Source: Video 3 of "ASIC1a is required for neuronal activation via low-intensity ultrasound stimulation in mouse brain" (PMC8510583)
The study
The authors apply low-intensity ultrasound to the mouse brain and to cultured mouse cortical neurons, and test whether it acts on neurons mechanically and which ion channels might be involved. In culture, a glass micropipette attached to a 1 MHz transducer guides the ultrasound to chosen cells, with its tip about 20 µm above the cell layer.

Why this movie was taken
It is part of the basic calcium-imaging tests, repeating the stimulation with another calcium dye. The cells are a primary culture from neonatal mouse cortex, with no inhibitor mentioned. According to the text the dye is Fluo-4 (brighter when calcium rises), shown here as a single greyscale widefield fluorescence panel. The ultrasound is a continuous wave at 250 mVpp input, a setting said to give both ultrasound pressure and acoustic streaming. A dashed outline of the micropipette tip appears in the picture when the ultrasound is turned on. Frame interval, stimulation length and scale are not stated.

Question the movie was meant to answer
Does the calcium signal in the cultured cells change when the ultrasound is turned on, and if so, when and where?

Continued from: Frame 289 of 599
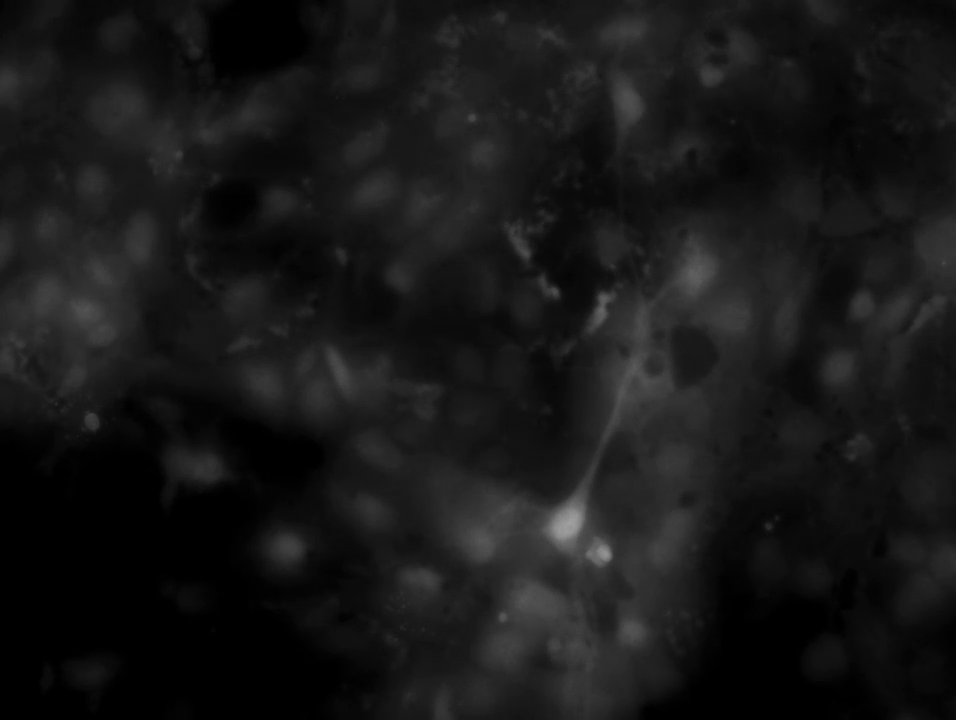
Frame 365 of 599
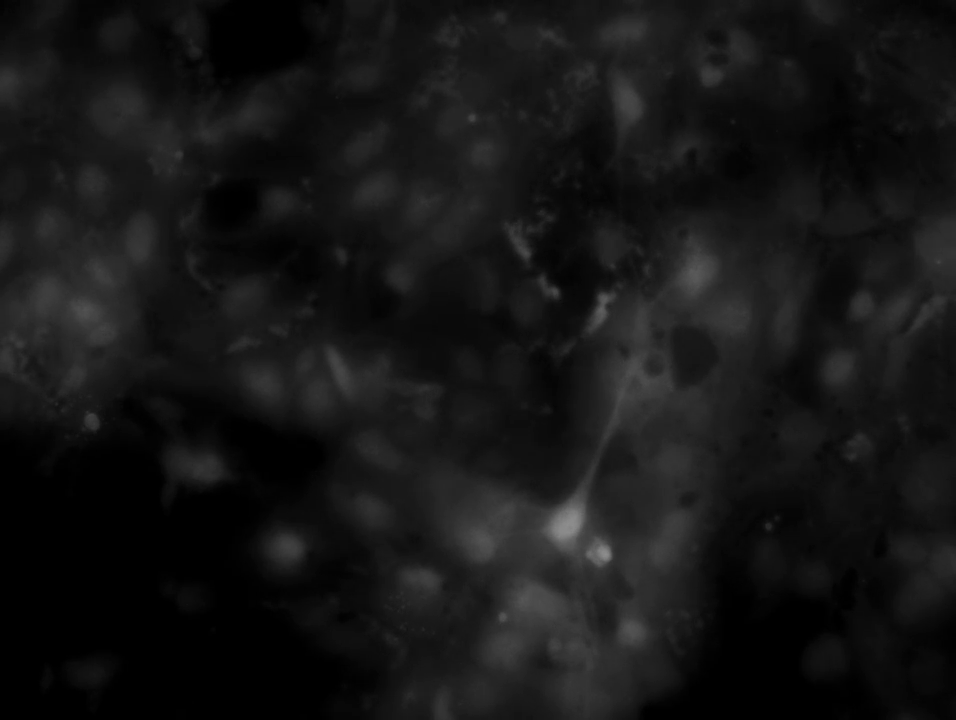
The neuron keeps drawing its calcium down, still without a second transient. The soma's Fluo-4 falls about 10% from frame 289 to 365, leaving some 40% of its rise. The thick process falls further, to nearly a third. Most other cells dim too, by about 6%, so bleaching, dye loss or focus drift may now account for half or more of the neuron's apparent loss, and true clearance is slower than the raw signal suggests.

The decline has now outlasted the roughly 30-frame stimulus many times over. A tail this long is probably paced by slow calcium return from mitochondria and by buffering on dye and proteins, with plasma-membrane pumps working at low rates because calcium is already closer to rest. Weak residual entry cannot be excluded. The probable nucleus is still clearly brighter than the cytoplasm around it, with little change in their ratio.

The neuron keeps its shape and no neighbouring soma gives a transient, so neither delayed injury nor late network recruitment is visible.

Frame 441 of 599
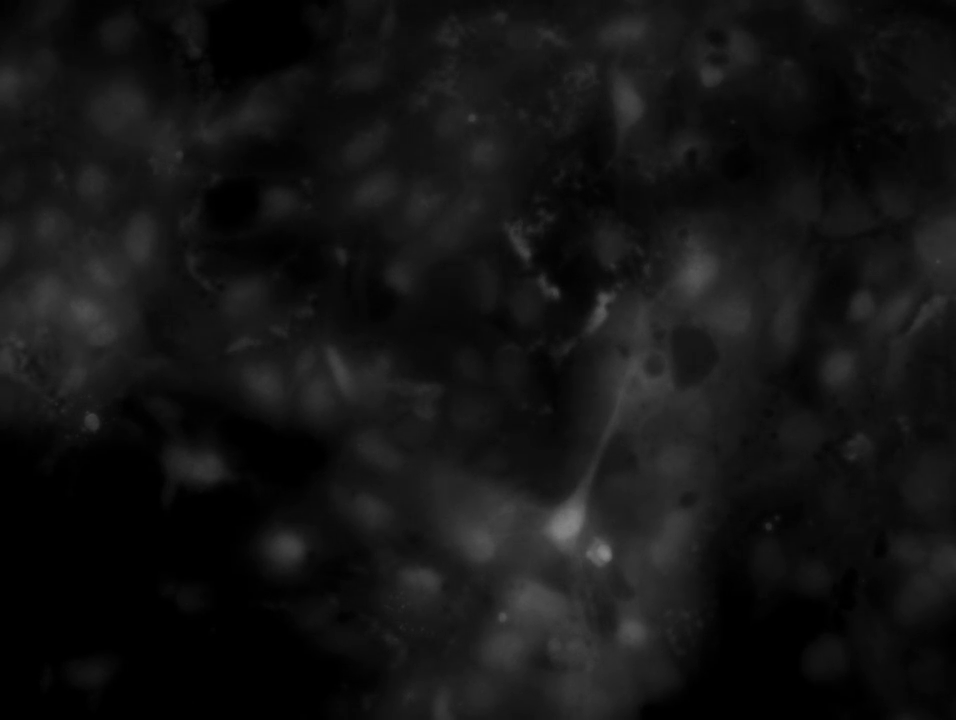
The neuron's own calcium decline is now hard to see. Its soma loses about 7% of its Fluo-4 signal from frame 365 to 441, no more than the typical cell in the layer loses over the same frames, while the thick process dims slightly. Much of this fall may therefore be bleaching, dye loss or focus drift, although a little clearance could be hidden in it. The soma is still well above its resting signal, keeping about a third of its rise.

A plausible reading is that extrusion has slowed to the point where leak and any mitochondrial return nearly balance the pumps, at a level above the original rest. The oval core still stands out, but it did so faintly before stimulation too, as expected where the soma is thickest, so it says little about nuclear calcium at this stage.

The compact body beside the neuron keeps its two-lobed form and simply dims, with no sign of blebbing, condensation or movement. No cell at the sparse edge and no other soma shows a transient, so late network recruitment is still absent.

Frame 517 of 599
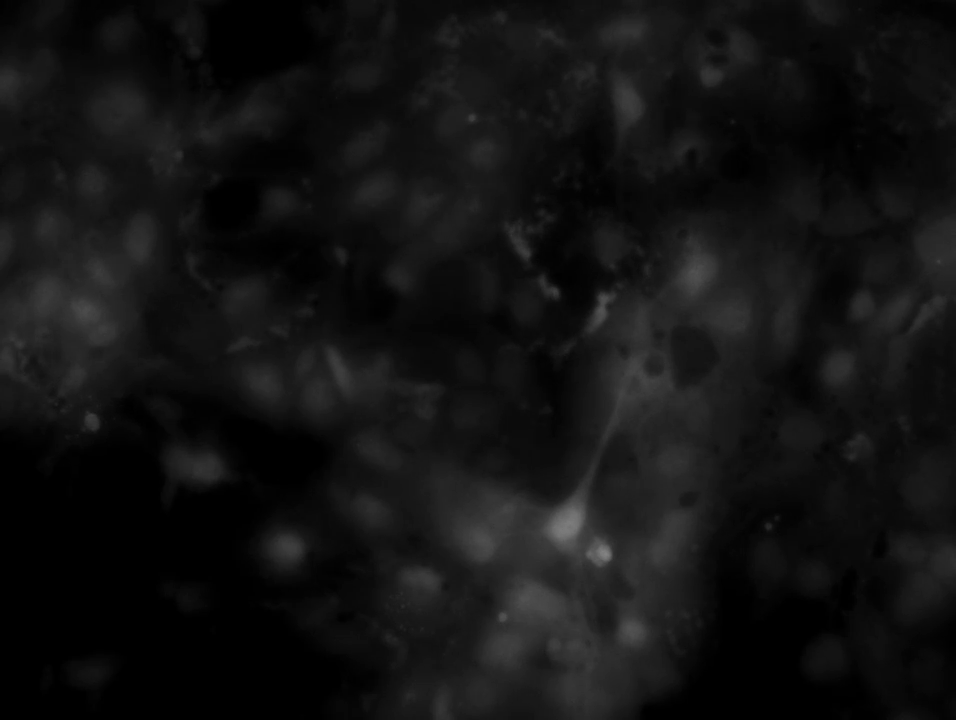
The neuron shows no clearance that can be told apart from the general dimming of the culture. Its soma loses about 6% of its Fluo-4 signal from frame 441 to 517 and the thick process a little, while other cells lose about as much. Calcium extrusion and leak are probably close to balanced, but at a level still above the signal before ultrasound. Slow mitochondrial return, weak residual entry or impaired extrusion could each hold calcium there, and a lasting change in dye or focus could mimic it.

The probable nucleus remains somewhat brighter than the rest of the soma, only a little more than it was at rest.

The compact body keeps its lobed form while dimming with the rest of the layer, as expected of a dye-filled, inactive body. The cells at the sparse edge nearest the former tip position, and the surrounding somata, show no transient, so neither rebound firing nor a delayed network response is visible long after the ultrasound.

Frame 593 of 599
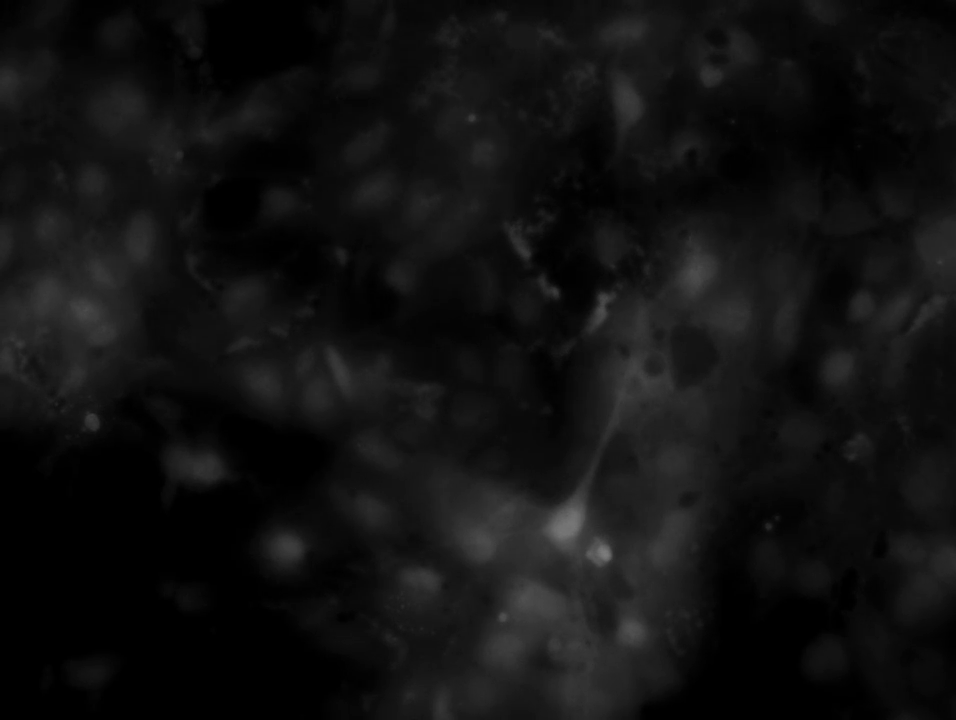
The neuron has settled at a raised level and not at its original rest. Its soma loses less than 4% of its Fluo-4 signal from frame 517 to 593, slightly less than other cells lose, with no transient in the soma or thick process. The soma is still about 30% brighter than before ultrasound, while many other cells have fallen below their starting signal, so bleaching cannot explain the offset. Entry and release are probably matched by extrusion and uptake at a higher calcium, though dye changes or a small focus change could contribute, and Fluo-4 could miss sparse spikes. The compact body keeps its lobed outline, and the isolated cells at the sparse edge show no transient.

Looking back, this one neuron gave the clear response: the layer near the tip moved soon after ultrasound onset, calcium began to rise a few frames later, kept climbing during stimulation and took hundreds of frames to fall. That order after a quiet baseline supports an ultrasound-evoked response, while the partial recovery and intact shape argue against gross membrane rupture. One trial cannot exclude coincidence, and without blockers the movie cannot identify the channels or show whether pressure or streaming acted on a neurite or the soma.

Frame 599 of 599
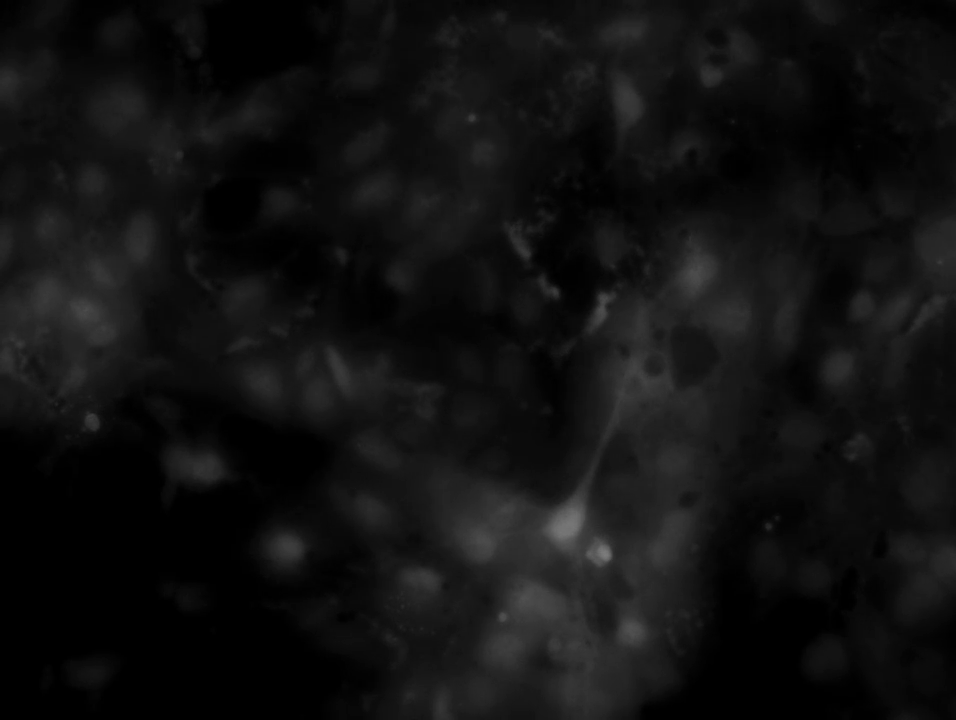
The culture ends the recording quiet: the neuron holds its steady but still raised Fluo-4 signal from frame 593 to 599, with no change in the soma or thick process. Calcium entry and leak are probably matched by extrusion and uptake into stores, at a level above that before ultrasound. The compact body, the surrounding somata and the cells at the edge of the cell-poor area near the former tip position are also unchanged, so no late transient or network response appears.

These six frames are too few to show a slow drift and add little beyond confirming that nothing new has begun. The neuron was not stimulated again, so the movie shows that it could clear most of its load, but not whether it can still fire or would answer a second ultrasound pulse. A repeat on the same cell, with and without channel blockers, would test both the reproducibility and the route of calcium entry.

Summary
Cortical neurons hold cytosolic calcium low with pumps, exchangers and internal stores, so brief entry gives a large Fluo-4 signal. The culture had no transients until frame 99. The ultrasound outline was present from frame 100 to 129, and from frame 102 loosely attached material and thin cell edges near the tip shifted, so the layer felt a force before any neuron responded. One pyramidal-like neuron, well away from the tip, stayed at baseline through frame 107. At frame 108 its processes had gained about half of their eventual rise and its soma about a sixth; the processes levelled off by about 115 and the soma by about 125. Spiking through voltage-gated channels, perhaps with store release, is a probable cause. The displaced material sprang back from about frame 128, but the soma stayed high and then declined slowly, together with its neurites, keeping about half of its rise at frame 289 and somewhat over a quarter at the end. After about frame 365 it dimmed no faster than other cells, so it settled above its starting signal. Its shape stayed intact.

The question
The calcium signal does change after ultrasound is turned on, clearly in one neuron. Frames 1–99 show the quiet baseline, frames 102–107 movement without a neuronal calcium rise, and frames 108–125 the rise in processes and soma; the signal outlasts the stimulus. A faint diffuse lift covers the layer from frame 104 but outlines no cell, so its source is unknown, and cells near the tip gave no separate response. The lower thin neurite reaches the edge of the cell-poor area, where the layer moved, which would allow excitation through a neurite, but no travelling signal is resolved. In the paper's companion recording at a setting dominated by ultrasound (Video 1), neither movement nor a calcium rise is seen; Video 2, with streaming, shows both. That supports a mechanical cause, although those are different cultures and dye responses, and this is one trial without a blocker. If the roughly 30-frame outline lasts 3 s, as stated for Video 2, the rise began a little under a second after onset.

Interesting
1. One distant neuron responds while somata nearer the tip stay quiet. A neurite lying in the moved part of the layer, or this cell's channel content or excitability, could explain it; the selectivity is clear, the cause a guess. Aiming the pipette at traced neurites and then at the soma, with and without tetrodotoxin, would test whether spikes carry the response.

2. The soma remains about 30% above its starting signal hundreds of frames later, while many other cells have dimmed below theirs. Slow mitochondrial return, weak residual entry or impaired extrusion could sustain it. I am fairly sure of the offset, less sure it is all calcium, since Fluo-4 is not ratiometric. A ratiometric dye, longer recording, mitochondrial uptake block and a repeat stimulus would help.

3. The processes lead the soma, and the bright oval core gains signal last. Dendrites before nucleus is also the order in depolarised hippocampal neurons (PMC9795003), so calcium probably reaches the nucleus, where it could influence transcription. Confidence is moderate, because soma thickness and nuclear dye behaviour can mimic the core, which stays visible to the end. A nucleus-targeted calcium sensor imaged confocally, followed by phospho-CREB or c-Fos staining, would test it.

